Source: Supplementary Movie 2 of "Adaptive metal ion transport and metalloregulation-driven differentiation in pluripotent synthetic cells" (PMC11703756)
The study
The authors build synthetic cells from giant unilamellar vesicles (GUVs) of the lipid POPC, load them with metal-free, dormant metalloenzymes, and use ionophores that carry particular metal ions across the membrane to test whether each enzyme can be switched on from outside. There are no living cells.

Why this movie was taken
It belongs to the tests of single enzymes. The GUVs contain apo-phospholipase A2 (apo-PLA2), which needs Ca2+ and cleaves fatty acid chains of phospholipids. CaCl2 is in the outer solution and ionophore C (ionomycin, a Ca2+ carrier) has been added; the paper's usual doses are 100 µM and 1 µM. Magenta/purple is the membrane dye, probably DiD; nothing inside the GUVs is labelled. Single panel, confocal microscopy. The printed clock reads 00:02 in the first usable frame and 00:29 in the last; its units are not stated. Scale bar 30 µm. GUVs can move in the sample, so a vesicle in a late frame may not be one seen earlier.

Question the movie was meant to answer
What happens, if anything, to the membrane, shape and number of apo-PLA2-loaded GUVs after ionophore C is added with Ca2+ outside, and when?

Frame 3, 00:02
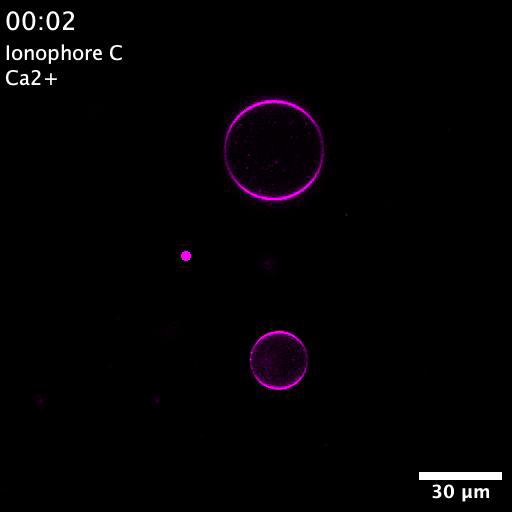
Each synthetic cell here is a giant vesicle bounded by a single POPC bilayer, with unlabelled apo-PLA2 trapped in its lumen. The enzyme is dormant because, as known from other work, secreted-type PLA2 needs Ca2+ in its active site to cut the sn-2 ester bond. In POPC that cut releases oleic acid and leaves lysophosphatidylcholine. Ca2+ outside hardly crosses a bare bilayer, so ionomycin has to ferry it in, usually in exchange for protons. The experiment asks whether this import wakes an enzyme whose substrate is its own container. If so, hydrolysis should start at the inner leaflet, and the products could unbalance the leaflets, change tension and eventually open the membrane.

At 00:02 both vesicles are still intact: the membrane dye traces closed, smooth, round contours, about 36 and 21 µm across, with no visible gap, bud or fluctuation. This is also when the movie's caption first lists Ca2+; ionophore C is listed from 00:01 and nothing at 00:00, when the same two vesicles were already round and about this size. Neither addition has therefore changed them visibly, though both vesicles shifted about 25 µm as the ionophore caption appeared. The dye's stronger signal at two opposite poles of each vesicle probably reflects dye orientation relative to polarised excitation, not lipid domains. Ca2+ entry and early hydrolysis are invisible here, so the enzyme could already be turning on.

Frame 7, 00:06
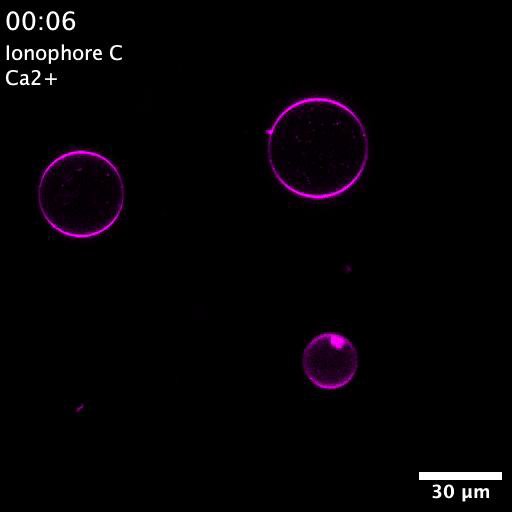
The vesicles are still holding together at 00:06, so any hydrolysis has not yet breached a membrane in view. The larger original vesicle keeps its 36 µm diameter and smooth contour, with one small bright spot now on its rim. That could be a first bud or an adhering lipid particle. A third intact vesicle, about 31 µm across, has drifted in; it is not a product of division.

The smaller vesicle differs: since 00:03 it carries a dye-rich body about 5 µm across, which now sits against its membrane. If Ca2+ has woken PLA2, lysolipid and oleate could be driving lipid to fold or collect there. But the vesicle's rim blurred, its section narrowed by about a tenth and its interior haze rose just as the body appeared. That combination is what a section moved away from the equator would show, so the focal plane has probably revealed an older aggregate, and the narrower ring is no evidence of membrane loss.

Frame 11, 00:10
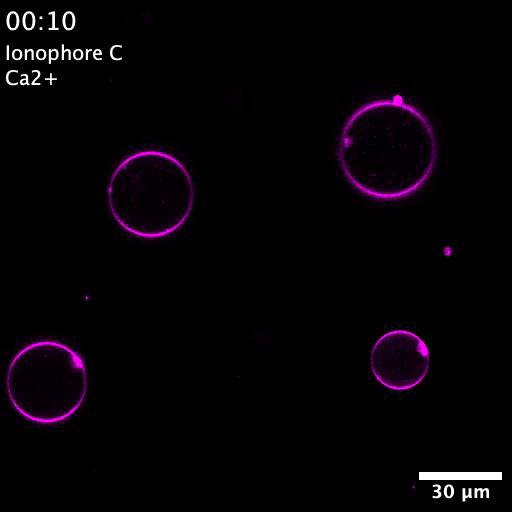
The apo-PLA2 vesicles still hold their membranes at 00:10: every contour is closed and round, with no pore, collapse or division. If imported Ca2+ has woken the enzyme, its lysolipid and oleate are still being accommodated in the bilayer. The fourth vesicle, about 28 µm across, entered from outside the view, and the original three moved together by about 25 µm, so flow or a stage shift rather than vesicle activity carried them.

The smaller vesicle measures 21 µm again with a sharp rim, which confirms that its apparent loss was focal. Its dye-rich body dropped out of view at 00:09 and returned, so it is probably a lasting lipid deposit. The largest vesicle now shows a body of about 3 µm outside its membrane and a fainter one inside. Its rim blurred and its section shrank to about 34 µm, so these may simply have come into focus.

The newcomer arrived already carrying such a body. Hydrolysis could collect lipid this way, but aggregates left from vesicle preparation would look the same.

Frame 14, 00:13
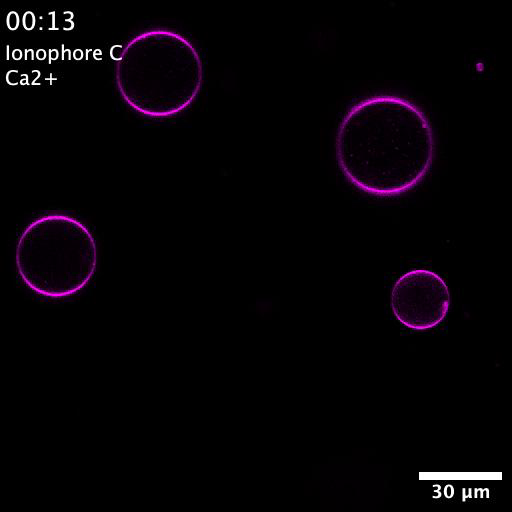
By 00:13 the apo-PLA2 vesicles still show no sign that hydrolysis is costing them membrane. All four remain closed and round, at about 34, 30, 28 and 21 µm, unchanged since 00:10 to within measurement error. In other work, a fluid bilayer stretches by only a few percent in area before it breaks. A taut sphere losing much lipid should therefore rupture, or leak and shrink, so the enzyme is either still largely inactive or its lysolipid and oleate are mostly staying in the bilayer.

The dye-rich bodies blur into haze rather than shrink in focus. The smallest vesicle's returns at a new place on the rim, so rotation or sliding along the membrane probably explains this better than digestion.

Between 00:12 and 00:13 two vesicles move about 45 µm and the smallest about 23 µm, while the largest barely moves. A stage shift alone cannot do that; uneven flow, perhaps with the largest vesicle stuck to the glass, could.

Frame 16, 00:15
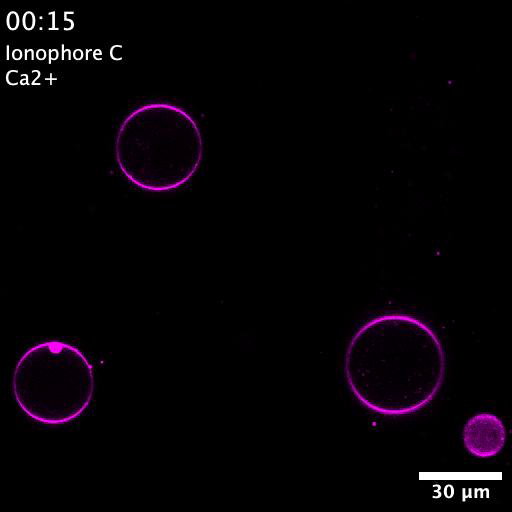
By 00:15 three apo-PLA2 vesicles still enclose their lumens in round, unbroken membranes, about 35, 31 and 28 µm across, so imported Ca2+ has not yet led to visible membrane loss. The 28 µm vesicle again shows a dye-rich body of about 5 µm, bulging inward from an otherwise smooth membrane. It arrived with one, so a returning lipid deposit is likelier than new folding driven by lysolipid.

The fourth position is the uncertain one. The 21 µm vesicle was still a hollow ring at 00:14, but at 00:15 only a 15 µm body filled with membrane dye lies near the largest vesicle. It could be the small vesicle cut near its cap, or another lipid-filled object, perhaps the one that was out of focus at 00:14. Collapse by PLA2 would need intermediate stages, and none are visible.

The largest vesicle has now moved about 80 µm, more than the others, so it is not stuck to the glass as I suggested, or has come free.

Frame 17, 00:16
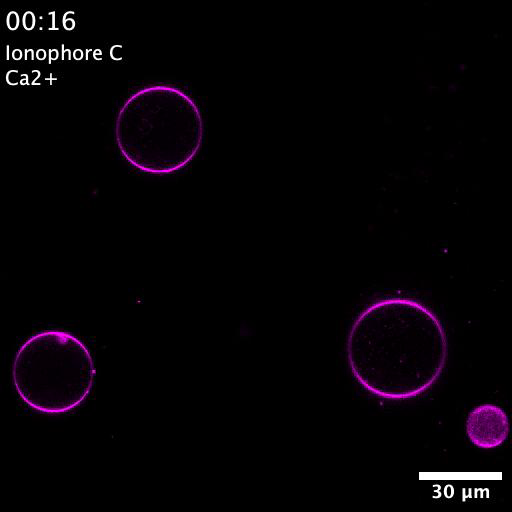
The apo-PLA2 vesicles lose no visible membrane between 00:15 and 00:16. The three hollow ones stay closed and round at about 35, 31 and 29 µm, so if imported Ca2+ has activated the enzyme, its products have not yet opened a bilayer.

The dye-filled body also holds steady at 15 µm, which argues against a vesicle caught in mid-collapse. Its distinct rim is brightest at two opposite poles, as in the hollow vesicles, and encloses dye throughout. I now favour a vesicle packed with lipid or smaller vesicles over the cap section I suggested, since a tilted cap should give a blurrier edge. Whether it replaced the 21 µm vesicle or derives from it remains unresolved.

In the 29 µm vesicle, the inward dye-rich body becomes hazier while it and a small rim spot both shift clockwise, by roughly 10° and 20°. If the spot is the same one, this supports rotation or membrane sliding rather than digestion. All four objects drift 3–6 µm in a similar direction, probably carried by flow.

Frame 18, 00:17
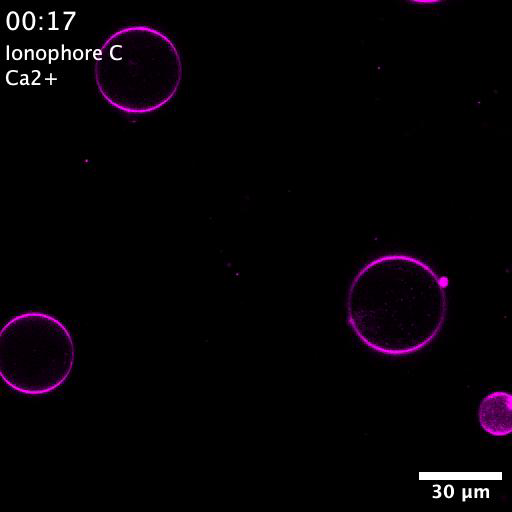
The apo-PLA2 vesicles keep their membranes closed through 00:17, so hydrolysis by Ca2+-activated enzyme, if under way, has still not opened one. The three hollow vesicles remain round at about 35, 31 and 29 µm.

The largest now carries a dye-rich body of nearly 4 µm on its outer surface, with a small thickening and faint haze almost opposite. A single-membrane bud that size would need only about 1% of the vesicle's area, so the constant diameter cannot exclude budding driven by lysolipid. However, the body is filled with dye rather than ring-like, and this vesicle showed a similar outer body at 00:10. A lipid deposit returning to the focal plane is therefore likelier.

The 29 µm vesicle has lost its inward body and rim spot from view while its membrane stays smooth, as rotation would explain. The dye-filled vesicle remains packed, with a brighter patch near its rim.

The vesicles move unequally, from about 6 to 23 µm, which again suggests uneven flow.

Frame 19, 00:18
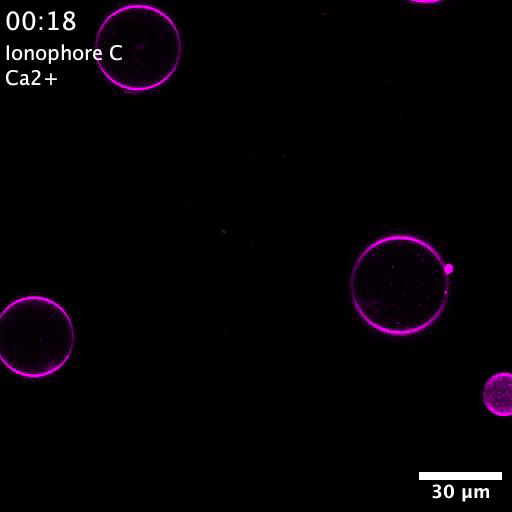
Over this interval the apo-PLA2 vesicles again lose no measurable membrane, so hydrolysis by Ca2+-activated enzyme, if it is under way, remains below what contour and size can reveal. The three hollow vesicles keep round, closed membranes at about 35, 31 and 29 µm.

The dye-rich body on the largest vesicle stays attached and nearly 4 µm across while shifting about 8° clockwise. It neither grows nor pinches off, which favours a lasting lipid deposit over an actively enlarging bud, though one interval cannot rule out a stalled bud. The thickening on the opposite side is no longer visible and a tiny spot now sits on the rim near the body; rotation or particles crossing the focal plane probably explain both.

The dye-filled vesicle remains packed, its brighter patch probably carried out of view. These four drift together by 6–8 µm, but a fifth vesicle, barely in view, stays put, perhaps stuck to the glass, which favours flow over a stage shift.

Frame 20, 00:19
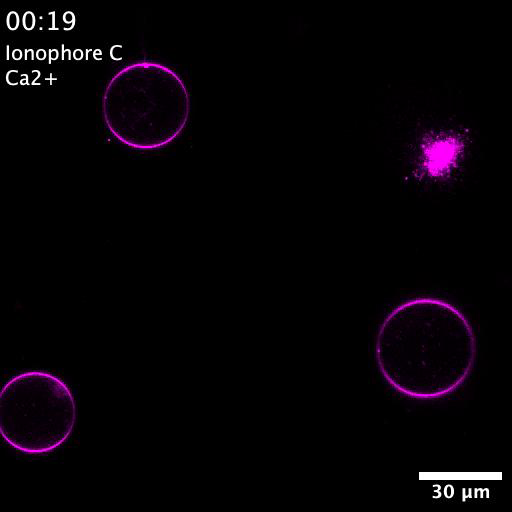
The first sign of possible membrane breakdown is a dense, ragged mass of dyed lipid, about 15 µm across and ringed by tiny fragments, with no surrounding rim. A vesicle whose bilayer failed could collapse into such debris, and Ca2+-activated PLA2 could cause that by converting POPC to lysolipid and oleate. No vesicle is seen bursting, however. The fifth, barely visible vesicle is now missing, and it is a plausible source: the drift that moved its neighbours should have carried it further into view, and had it stayed stuck its edge would still be visible. Still, the mass lies more than 50 µm from where that vesicle last showed, farther than the neighbours moved, so an older aggregate carried in by flow remains possible.

The three hollow vesicles remain closed and round at about 35, 31 and 29 µm, having drifted 21–27 µm; the dye-filled one probably left the view. The largest no longer shows its outer deposit, with no membrane loss, so rotation or detachment is likelier than digestion. The 31 µm vesicle has a new spot on its rim with a faint thread outside, possibly a membrane tether drawn out by flow.

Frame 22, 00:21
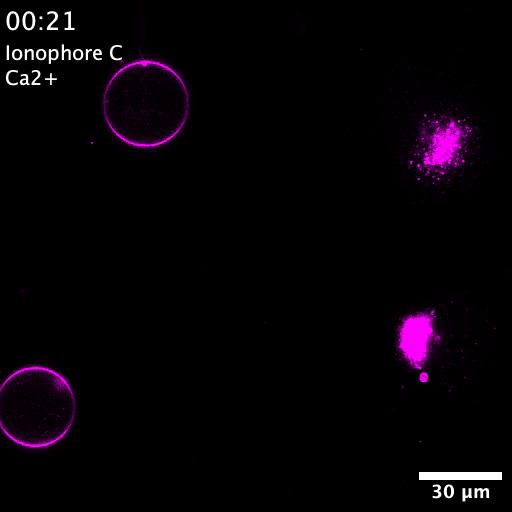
The largest synthetic cell bursts and collapses, the first breakdown caught directly. At 00:19 its membrane is round and about 35 µm across. By 00:20 one side is flattened and streaked with displaced membrane while the rest still holds its curve, perhaps a failing bilayer caught mid-scan. By 00:21 the lumen's boundary is gone, leaving a dense dyed mass about 12 by 20 µm within the old outline, with a 3 µm ring-like body beside it, probably a resealed fragment.

With no shrinkage beforehand, this looks like a threshold failure: Ca2+-activated PLA2 probably builds up lysolipid and oleate until the membrane can no longer hold together. Osmotic, light or contact damage remains possible without a control.

The earlier ragged mass loosens into a fragment cloud 22–25 µm wide, so a vesicle that had already collapsed now seems likelier than an old aggregate. The 31 and 29 µm vesicles stay closed, perhaps because enzyme load or Ca2+ entry differs between vesicles.

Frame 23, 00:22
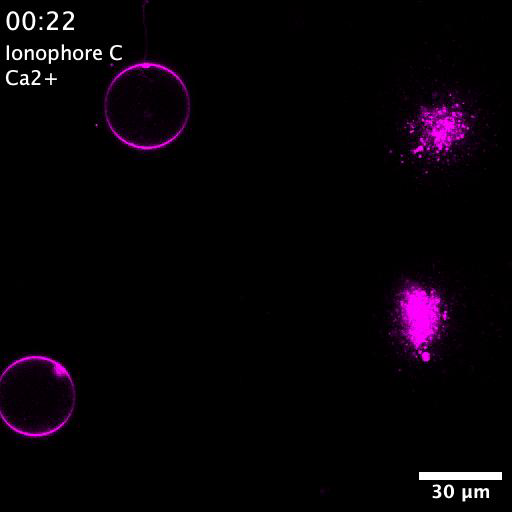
The collapsed synthetic cell is now coming apart into small pieces. Its dense mass loosens from about 12 by 20 µm to roughly 15 by 24 µm, and separate granules appear around its edge. The first ragged mass took the same course and is now a sparser cloud of distinct particles, which strengthens the case that it too was a burst vesicle. Rupture frees the enzyme into the Ca2+-rich bath, so PLA2 could now cut exposed lipid without ionomycin, with lysolipid and oleate weakening the remnants. Flow and focus could also spread the debris. The 3 µm body beside the mass now looks filled, so calling it a resealed fragment is less secure.

The 31 and 29 µm vesicles remain closed, so any enzyme released nearby has not visibly breached them. The larger one's thread is clearer, running over 20 µm from the rim spot, which supports a membrane tether. The smaller one's inward deposit has probably returned to focus.

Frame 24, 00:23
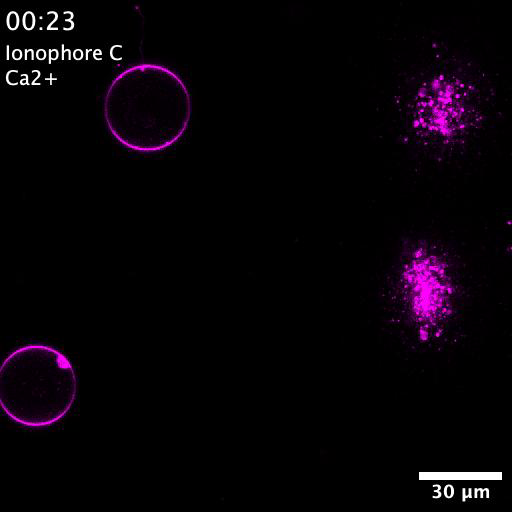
The lipid left by the burst synthetic cell is losing cohesion: the whole cloud lengthens from about 31 to 37 µm, and granules of 1–2 µm resolve within and around a core that stays near 14 by 21 µm but becomes less dense. The older cloud has gone further, into sparser, separate particles. Bilayer patches normally tend to stay together or reseal, so this fits PLA2 continuing to cut exposed POPC: lysolipid favours strongly curved fragments, and released oleate might form calcium-rich particles. Flow or a changed focal plane could also loosen the debris. The 3 µm body first seen beside the burst keeps its place at the cloud's trailing end. It now looks irregular, with a smaller piece beside it, so whether it is a resealed fragment or a clump stays open.

The 31 and 29 µm vesicles remain closed and unchanged in size, so breakdown is still selective. The larger one's thread ends in a small bead about 21 µm from its membrane, consistent with a tether pulled by a drifting particle. The smaller one's inward deposit sharpens to about 5 µm, supporting a lasting deposit that moves through focus.

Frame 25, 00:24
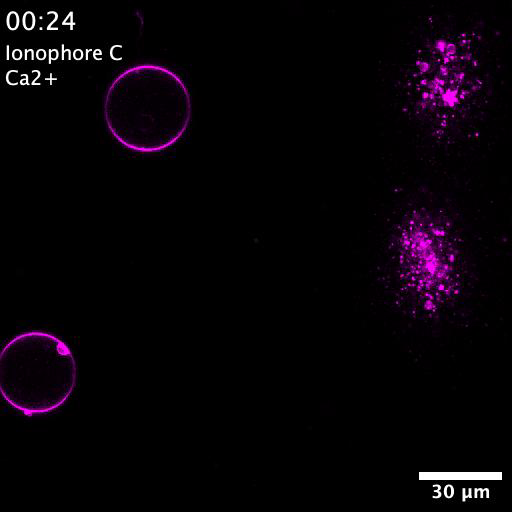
The burst synthetic cell's lipid disperses more slowly now: the cloud as a whole grows little, to about 23 by 38 µm, while its dense core shrinks from about 14 by 21 to 11 by 15 µm and breaks into smaller clumps among separate granules. Continued PLA2 cutting of exposed POPC would fit, though flow could spread pieces that no longer hold together.

The older cloud complicates that picture. It now contains coarser bodies, some ring-like and 3–4 µm across, plus a 5 µm clump. Some remnants may therefore reseal into small vesicles or clump together, perhaps with Ca2+ bridging released oleate, although a new focal plane could reveal them too. Steady digestion into ever finer pieces is not supported there.

The 31 and 29 µm vesicles stay closed and unchanged in size. The larger one's thread is faint near the membrane, but its far end is still in view, slightly closer at about 20 µm instead of 22. The debris meanwhile drifts about 11 µm the opposite way, so the thread has probably not come loose; it may be a tether beginning to shorten. The smaller one's inward body now has a dimmer centre, so it may be a membrane-bound pocket rather than the solid lipid deposit I proposed; a small spot has also appeared on its outer rim.

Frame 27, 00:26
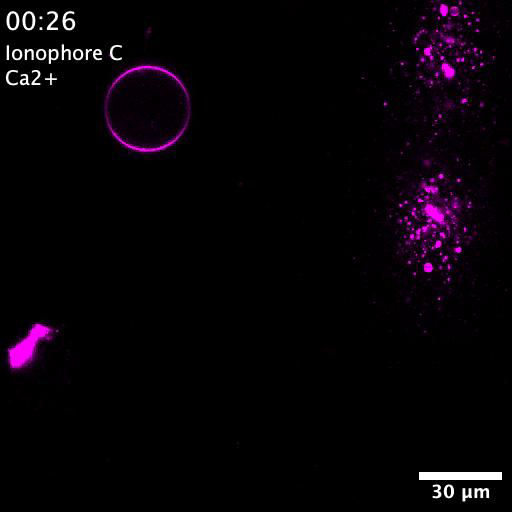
A second synthetic cell bursts directly in view. At 00:25 the 29 µm vesicle is still round, closed and unchanged in size. By 00:26 it has collapsed into a dense dyed mass about 8 by 21 µm within its old outline. As in the first burst, no shrinkage comes beforehand, which fits lysolipid and oleate building up in the bilayer until it fails abruptly. It lies about 150 µm from the older debris, so hydrolysis from its own lumen seems likelier than attack by released enzyme. Its inward body and rim spot show no clear change before failure, so their role is unknown.

The older remnants are coarsening as well as scattering. The 3–4 µm body shed beside the first witnessed burst is still at that cloud's trailing end and round again, so it may be resealed lipid that resists digestion. The same cloud has a compact 7 µm clump, so its core is not simply breaking up as I said at 00:24. Flow carries both clouds, and their edges now mingle.

The 31 µm vesicle stays closed and still, perhaps adhering to the glass, while the far end of its thread draws in from about 20 to 15 µm against the debris's drift. That suggests a tether pulled back by membrane tension; its later fate will show whether this vesicle is resistant or merely slower.

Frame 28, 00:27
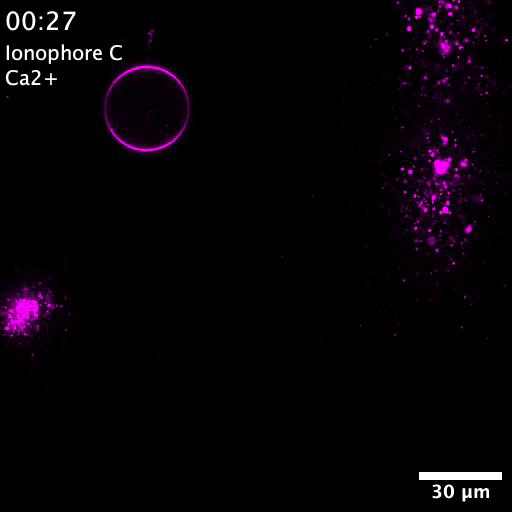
The second burst synthetic cell is already breaking into granules. Its smooth mass, about 8 by 21 µm at 00:26, is now a speckled core about 14 µm across in a haze of fine particles some 25 µm wide, partly cut off by the edge of the view. The first burst also went from compact lipid to granules, so the sequence repeats far from the older debris. That fits PLA2 cutting the exposed POPC, with lysolipid destabilising the collapsed sheets, though a burst bilayer could also be scattered by flow.

The older clump persists, rounder and about 6 µm across, so some lipid resists dispersal, possibly held by Ca2+ and oleate.

The 31 µm vesicle remains closed and fixed while debris drifts 12–17 µm, strengthening the case for adhesion to the glass. Its thread, in view since 00:19, is now a beaded strand about 7 µm long whose far end lies about 14 µm from the membrane, closer than before although the debris drifts away. A free strand should have gone with the debris, so a tether that has shortened and pearled, with its stem too thin or out of focus to see, is the likelier reading.

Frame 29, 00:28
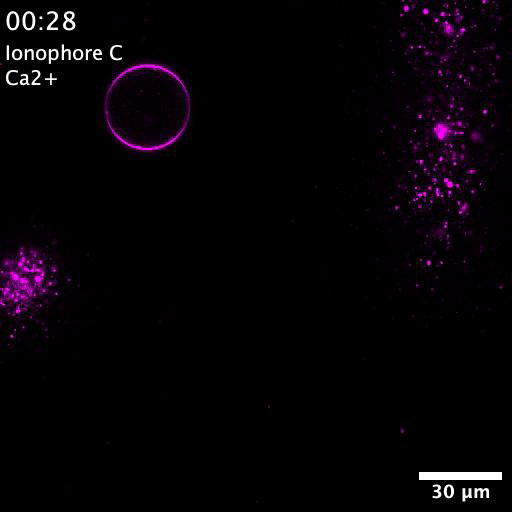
The second burst synthetic cell loses its last continuous lipid. The dense core, about 14 µm across at 00:27, has opened into separate 1–2 µm granules and a few larger clumps, spread over at least 20 by 24 µm with a sparse trail behind. It went from compact mass to granules in about two clock units, close to the first burst's pace. Both clouds drift about 12 µm in the same direction, so bulk flow alone does not explain the core coming apart, though shear or a focus change could help. PLA2 cutting exposed POPC into lysolipid and oleate remains a likely driver.

The older clump, still about 5–6 µm, keeps resisting dispersal.

The 31 µm vesicle stays closed, round and almost motionless, so its enzyme has not visibly breached it. The strand outside it is gone except for a very faint speck about 17 µm away. It may have detached and begun to follow the debris, left the focal plane, or been drawn in. Its earlier approach against the drift still favours a tether over loose lipid.

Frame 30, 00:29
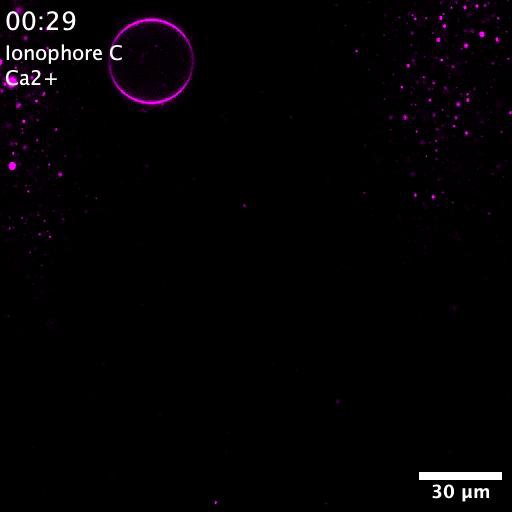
The synthetic cells end this movie split between dispersed lipid and one intact survivor. The 31 µm vesicle is still closed and round, so its PLA2 stayed inactive, had too little Ca2+ or enzyme, or has not yet brought the membrane to failure. It has shifted about 16 µm, so either it was not firmly stuck to the glass as I suggested, or the stage moved.

The second burst's packed granules have given way to sparse particles, with one compact body about 3 µm across. The older cloud is also thinner and its 5–6 µm clump is no longer seen. Both clouds moved the same way as the vesicle, and partly out of view, so dilution and loss of focus may explain this as well as continued hydrolysis.

Overall, two vesicles went from round to collapsed within one or two clock units, at 00:20–00:21 and 00:26, without shrinking first. Abrupt failure after hidden lysolipid and oleate build-up fits, but proof needs controls without Ca2+, ionomycin or enzyme.

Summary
Each synthetic cell is a POPC vesicle holding dormant apo-PLA2. Ionomycin should carry Ca2+ inward and wake the enzyme, which then cuts its own container into lysophosphatidylcholine and oleate. Neither Ca2+ entry nor hydrolysis is labelled, so only the membrane's fate is visible.

The captions list ionophore C from 00:01 and Ca2+ from 00:02; at 00:00 the first two vesicles were already round. From 00:02 to 00:18 the hollow vesicles stayed round and closed without measurable shrinkage, while flow carried some in and out of view. A ragged lipid mass at 00:19 was probably a vesicle that burst unseen. The 35 µm vesicle, intact at 00:19, deformed at 00:20 and was a collapsed mass by 00:21. The 29 µm vesicle was intact at 00:25 and collapsed by 00:26. Both masses broke into granules within about two to three clock units, and the debris was sparse by 00:29, partly because it drifted or left focus. A 31 µm vesicle survived. The likeliest mechanism is hidden product build-up that ends in sudden loss of bilayer cohesion, perhaps helped afterwards by released enzyme.

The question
Two vesicles collapsed abruptly, 18–19 and 24 clock units after Ca2+ first appears in the captions, and a third probably burst before the 00:19 frame. Their membranes went from smooth and round to dense lipid, then to scattered granules; I saw no gradual shrinkage or division first. The number of intact vesicles in view fell to one by 00:29, but drift makes counting unreliable.

The movie answers partly. It clearly shows membrane destruction and its order. It does not show that PLA2 caused it or what fraction of vesicles fail. The clock's units are unstated; two separate additions within its first two steps make minutes likelier than seconds, which would put the delay near 20 minutes. A round outline also does not prove a sealed membrane: in the paper's three-enzyme movie a vesicle keeps closed outlines while its luminal sensor fades, although bleaching or sensor chemistry could add to that. In the paper's urease movie, which uses another ionophore and Ni2+, the main vesicle deforms and divides over 81 minutes by its clock without shattering. That contrast fits a PLA2-specific effect but is not a matched control.

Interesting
Failure is abrupt, asynchronous and not repaired. Pores in neutral POPC vesicles normally reseal, whereas detergent keeps them open by lowering edge tension and anionic lipid makes vesicles burst outright (PMC8188222). Lysolipid might act like the first and oleate like the second, with enzyme load or Ca2+ entry setting when. The same study found that Ca2+ stabilises charged membranes, which would work against the oleate route. I am confident of the timing, moderately of the cause. Imaging a luminal Ca2+ indicator and a fluorogenic PLA2 substrate in many vesicles, with controls lacking enzyme, Ca2+ or ionomycin, would test it.

Debris does not simply become finer. A 3–4 µm body stays at the trailing end of the first witnessed burst's cloud from 00:21 to 00:26, ring-like or round at both ends of that time, and a 6 µm clump persists to 00:28. They could be resealed vesicles or Ca2+–oleate aggregates; confidence is low because focus varies. A soluble bath dye, a fatty-acid probe and EGTA could separate these.

The survivor carried a probable membrane tether. Its far end moved from about 22 to 14 µm from the membrane between 00:23 and 00:27, against the debris's drift, as a tether pulled back by membrane tension would. If so, the survivor kept a cohesive membrane under tension while its neighbours failed, which could mean little hydrolysis there. Pulling tethers of known force before and after Ca2+ would test this.

